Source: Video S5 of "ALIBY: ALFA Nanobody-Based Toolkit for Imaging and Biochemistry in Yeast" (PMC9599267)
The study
The authors build plasmids to use the short ALFA epitope tag in budding yeast (Saccharomyces cerevisiae). A protein is tagged at its C terminus at its own genomic locus, and a nanobody that binds the tag (NbALFA), fused to the fluorescent protein mNeonGreen, is expressed in the same cell to make the tagged protein visible.

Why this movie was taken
It is one of a set of time-lapses testing the system on proteins with different locations and behaviours. The tagged protein is Myo1, a type II myosin heavy chain involved in cytokinesis. Left: Myo1-ALFA, seen through NbALFA-mNeonGreen made from the TEF1 promoter (green); nanobody not bound to Myo1 can also fluoresce. Middle: Cdc3-mCherry, a septin used as bud neck and cell cycle marker (red). Right: merge. Live cells in synthetic complete medium, laser scanning confocal, 7 z-slices 0.5 µm apart. One frame per minute, clock printed, 0 to 45 min. Scale bar 5 µm.

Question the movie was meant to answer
Where is the Myo1-ALFA signal relative to Cdc3-mCherry, and how do the two signals change over time?

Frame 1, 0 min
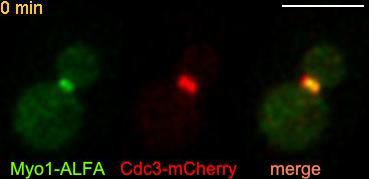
This budding yeast is preparing the site where mother and daughter will separate. Septins, including Cdc3, assemble into a collar at the bud neck that acts as a scaffold. Myo1, the only type II myosin heavy chain in this yeast, is recruited there. From other work, the septin hourglass splits into two rings at mitotic exit, and the actomyosin ring between them then constricts as Myo1 leaves and chitin synthase builds the primary septum. The experiment asks whether Myo1 carrying ALFA and a bound nanobody still follows this course, with Cdc3-mCherry as the clock.

The cell is now at a budded stage before septin splitting: the bud is roughly 2.5 µm across on a mother of about 4 µm, and Cdc3 forms one undivided band across the neck. Myo1 is concentrated at the same neck as a shorter bar, overlapping most of the septin band but leaving Cdc3 alone at one end. That fits a myosin ring seen nearly edge-on inside a wider collar, although the one-sided offset could partly reflect tilt or channel alignment. Constriction cannot be judged from one frame. The diffuse mNeonGreen in mother and bud is probably mostly nanobody not bound to Myo1, as TEF1 drives strong expression.

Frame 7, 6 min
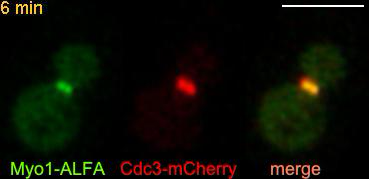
The cell is holding Myo1 in an assembled, non-constricting ring at the neck while it remains before septin splitting. Over these six minutes Cdc3 stays one undivided band, and the Myo1 bar keeps about the same length and brightness on top of it, with only frame-to-frame flicker. The bud shows no enlargement beyond that flicker.

The stability is informative, because in other work actomyosin ring constriction takes only several minutes once it starts, so this ring is probably still waiting for the mitotic exit signal. At this stage Myo1 is known to be tethered to septins largely through Bni5, with Iqg1 taking over later, which would explain why it sits within the intact collar. Those linkers are not seen here.

Cdc3 still extends past Myo1 at the same end of the neck throughout. Such a constant one-sided offset suggests tilt or channel misalignment more than a ring closing unevenly.

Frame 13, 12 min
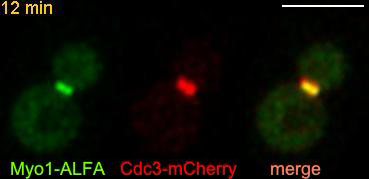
The cell is still before septin splitting, but it now carries more Myo1 at the neck: the Myo1 bar brightens by roughly a quarter between 6 and 9 min and stays at the higher level through 12 min, becoming more sharply defined. Cdc3 does not fall over the same minutes, so the balance shifts because Myo1 rises, not because septin is lost or bleached. This may reflect further Myo1 loading into the ring. In other work, Bni5- and Iqg1-dependent targeting of Myo1 overlap from the onset of anaphase (PMC12591035), and Iqg1 and its light chain Mlc1 hold Myo1 at the neck during cytokinesis (PMC7710916). Better focus could contribute, as Cdc3 also brightens by a few per cent.

The ring has not begun to close: the Myo1 bar keeps its length across the neck. Cdc3 remains one band with a slightly uneven outline at 11 min, but no gap divides it into two rings.

A dim area becomes clearer inside the mother from about 9 min, probably the vacuole, which excludes the cytosolic nanobody. Its appearance could simply reflect vacuole movement or a focus change.

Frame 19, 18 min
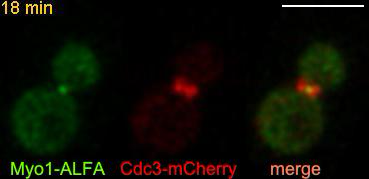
The cell has passed mitotic exit and is closing its actomyosin ring. The septins change first: at 14–15 min the Cdc3 band loses about a fifth of its signal and becomes notched and lobed, consistent with the hourglass reorganising into two rings, although the gap is not cleanly resolved. The drop is abrupt after more than ten steady minutes and the mother's faint Cdc3-mCherry background does not fall with it, so bleaching is an unlikely cause. A marked loss of septin signal at splitting is known from other work and is thought to reflect disassembly of the axial filaments (PMC11433133).

Myo1 still spans nearly its full length of about 0.9 µm at 15 min, then shortens at 16, is half as long and dot-like at 17 and only a faint dot at 18. Cdc3 does not narrow across the neck, so the myosin ring is closing inside septins that do not constrict with it. The dot lies near the middle of the former bar, which favours roughly concentric closure and supports tilt or misalignment as the cause of the earlier offset.

Myo1 first condenses, keeping its peak brightness as the bar halves, and most of it is then lost between 17 and 18 min. Myo1 therefore leaves as the ring finishes shrinking, while chitin synthase probably builds the primary septum behind it. ALFA with bound nanobody evidently permits rapid constriction here.

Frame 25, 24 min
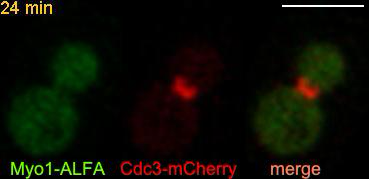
The cell has finished closing and dismantling its actomyosin ring: the last Myo1 dot is gone by 19 min and does not return through 24. From first visible shortening to loss took about three to four minutes, somewhat brisk beside the roughly five minutes given in other work (PMC4884668). Removal of Iqg1 through APC/C may help the remaining ring come apart. Freed nanobody would simply join the large diffuse pool, so these frames cannot tell whether Myo1 was dispersed or degraded.

With the ring gone, the two cytoplasms also draw apart at the neck: diffuse mNeonGreen between mother and daughter, still continuous in appearance at 19 min, thins to about two thirds of the cell level by 24. That is expected once a septum lies between them, though the septum itself is unlabelled.

The septins follow a separate course. Cdc3 does not narrow across the neck, and it reaches slightly further along the mother–daughter axis than the undivided collar did. Its pinched, multi-lobed outline at 19–20 min supports two rings seen edge-on. It looks more filled-in afterwards, and cup-shaped at 24, which may only be tilt or focus. Septins are known to outlast the myosin ring.

Mother and daughter remain adjoined, probably while secondary septa are being laid down before the hydrolases separate them.

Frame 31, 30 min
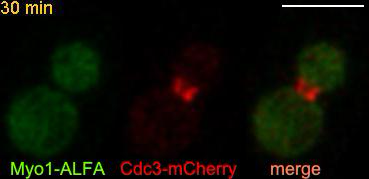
The contractile machinery is gone, and the cell is slowly remodelling the division site while septins still mark it. No Myo1 bar or dot reappears at the neck between 24 and 30 min, so the ring has not been rebuilt at the old site, and no new focus marks a next one. Only diffuse mNeonGreen remains, as expected for free nanobody, and it thins further between the two cells, to about half the cell level by 28–30 min, so the cytoplasms keep drawing apart.

Cdc3 does not narrow across the neck. Its signal is repeatedly strongest at the two sides and pinched in the middle, almost X-shaped at 25 min and bow-tied at 30. This fits hollow septin rings along the cortex, viewed nearly edge-on, though a gap between mother and daughter rings is still unresolved. The more filled-in shape at 29 min and the cup at 24 are transient, so probably focus or noise. Beneath that flicker the septin zone lengthens a little along the mother–daughter axis, as two rings would if they were being carried apart.

Mother and daughter stay attached. In other work, secondary septa thicken and the Ace2-driven daughter program supplies chitinase and glucanases during this stage; neither is visible here.

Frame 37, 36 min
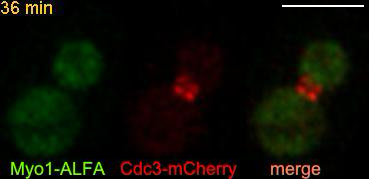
The cell is still between ring closure and separation, and its septins now give the clearest sign so far that they have become two rings. From 32 min, and best at 33, Cdc3 resolves into about four lobes, a pair on the mother side and a pair on the daughter side, with a dimmer centre that persists in varying form at 35–36 min. That is what two hollow rings seen nearly edge-on would give, each brightest at its two edges. The split itself probably dates from mitotic exit. The rings become resolvable now because they are moving apart: the septin zone has lengthened steadily along the mother–daughter axis, from about 0.5 µm before splitting to 0.7 µm, and the centres of mother and daughter have drawn about 0.2 µm further apart since 24 min with almost no growth of either cell. Septum laid down between the rings probably pushes them apart. A slow turn of the pair into the focal plane could add to this, but septin rings spread in the same gradual way in this study's Bni5-ALFA recording.

Cdc3 does not narrow across the neck, and Myo1 does not return. Known behaviour is for split septin rings to persist in mother and daughter until the next cell cycle (PMC11433133); no new ring is visible in either cell. The dim patch in the mother at 35–36 min is probably the vacuole again.

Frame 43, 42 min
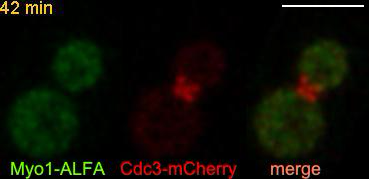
Mother and daughter are still joined between ring closure and physical separation, but they continue to draw apart very slowly. Their centres move a further 0.1 µm or so apart between 36 and 42 min while both cells keep nearly the same size, and the septin zone between them lengthens along the same axis. Thickening or loosening of the septum would both do this, and slow tilting of the pair could contribute. The daughter does not pivot, so septum digestion has produced no visible release.

More than 20 minutes after the Myo1 dot vanished, no Myo1 bar or dot has returned at the neck, and neither cell shows a fresh Myo1 or Cdc3 focus. Myo1 is known to arrive at the new budding site together with the septins (PMC12591035), so both cells are probably in G1 before that point.

Cdc3 does not narrow across the neck and keeps a lobed, roughly X-shaped outline, supporting two persistent septin rings. At 39 and 42 min the lobes on the daughter side look weaker or more splayed than the rest, but the pattern is more even at 40–41, so this is not evidence that one ring is coming apart.

The mother's dim interior, clear at 39–40 min and weaker afterwards, is probably its vacuole shifting or moving out of focus.

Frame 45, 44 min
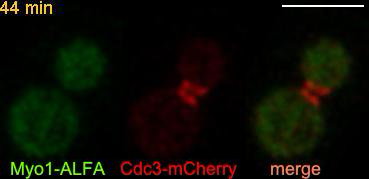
The division site now shows its two septin rings most clearly: at 43 min Cdc3 forms two roughly parallel bars, one on the mother side and one on the daughter side, about 0.6 µm apart, with a dim gap between them where the septum should lie. This strengthens the two-ring reading of the earlier X-shaped outlines.

At 44 min the bars diverge into a V, still close at one side of the neck but about 0.8 µm apart at the other, as the daughter-side bar tilts away. This is probably the first sign of separation, with hydrolases loosening the septum unevenly so that the daughter begins to swing on a hinge. The daughter's axis also turns by one to two degrees and its centre shifts slightly toward the open side. In this study's Bni5-GFP recording, the septin rings open into the same V, about 25 minutes after septin reorganisation, and the daughter then swings clear. Here the movement is still small, and a change in tilt or ring movement between z-slices remains possible.

Myo1 remains absent from both rings and from the gap, and neither cell shows a new focus. The actomyosin ring was thus transient within the longer-lived septins, and no next-cycle ring has visibly begun.

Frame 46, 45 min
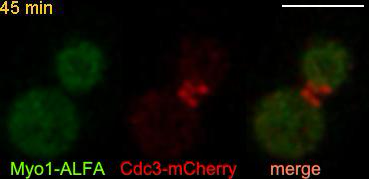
The two septin rings keep and slightly extend the splayed arrangement of the previous minute: mother-side and daughter-side Cdc3 still meet at one edge of the neck, while at the other they now stand about 0.9 µm apart. The same geometry over two frames makes pure noise less likely, and the daughter holds its small turn away from its earlier axis, although it does not swing further in this minute. Hinge-like separation is therefore the likelier reading, but the step is only about 0.1 µm and a tilted view of two rings could still explain part of the shape. The daughter-side ring now looks more broken, with a bright spot at its outer edge, as a hollow ring seen edge-on could give; one frame does not show disassembly.

Myo1 is still absent from the neck, leaving diffuse mNeonGreen, probably free nanobody. The movie ends before the daughter comes free or a new bud site appears. Overall, Myo1-ALFA overlapped the septin collar, closed and vanished within it by 19 min, while Cdc3 reorganised and outlasted it by at least 26 minutes, the order expected of native Myo1.

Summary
In budding yeast, septins form a collar at the bud neck that anchors Myo1. At mitotic exit, from other work, this collar reorganises into two rings and the actomyosin ring between them constricts, guiding septum formation. Here one mother–bud pair held Myo1 as a steady bar within an undivided Cdc3 band from 0 to about 13 min, with Myo1 rising by roughly a quarter by 9–12 min while Cdc3 did not fall. At 14–15 min Cdc3 abruptly lost about a fifth of its signal and became notched. Myo1 then shortened at 16, was a compact dot at 17, faint at 18 and gone by 19 min. Diffuse mNeonGreen, probably mostly free nanobody, then thinned between the two cells, to about half the cell level by 28–30 min. Cdc3 never narrowed across the neck, became lobed (pinched at 30 min), and spread steadily along the mother–daughter axis as the cells drew slowly apart. It showed two bars most clearly at 43 min, splaying into a V at 44–45 min, probably the start of separation. Myo1 never returned. The movie ended before the daughter came free or a new bud site appeared.

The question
The movie answers the main question clearly for this one cell. Myo1-ALFA lies at the bud neck, overlapping most of the Cdc3 band but leaving Cdc3 alone at one end (0–12 min). Myo1 then closes and disappears at 16–19 min, while Cdc3 changes shape without constricting and outlasts it by at least 26 min (30, 42 and 45 min frames). It answers only partly how closely closure follows septin splitting: Cdc3 reorganises first, at 14–15 min, one to two minutes before Myo1 shortens, but two separate rings are not clear until later. It cannot show whether Myo1 was dispersed or degraded, or whether tagging alters the timing, because there is no untagged control.

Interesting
First, Myo1 brightens by roughly a quarter before closure (6–12 min). This could be late Myo1 loading; confidence is moderate to low, since Cdc3 loss is ruled out but focus could contribute. Summed z-stack intensities over many cells, with Iqg1 or Mlc1 depleted, would test it.

Second, the ring closes in about three to four minutes, roughly toward its middle; Myo1 condenses first, and most of it is lost in the last minute or two. The speed is moderately certain at one-minute sampling; the symmetry is less so in a side view. Faster imaging of end-on necks, comparing Myo1-ALFA with and without nanobody against directly tagged Myo1 and using another ring marker, would show whether bound nanobody changes the rate.

Third, mother and daughter centres draw about 0.35 µm apart between 24 and 45 min with little growth, and the septin rings spread with them before splaying at 44–45 min. Septum deposition, then uneven digestion starting a hinge-like separation, would explain this; the study's Bni5-GFP recording shows the same V just before its daughter swings clear. Confidence is moderate, because slow tilting could contribute. Longer imaging with a chitin stain, in wild-type and cts1 or ace2 mutants, would distinguish these.

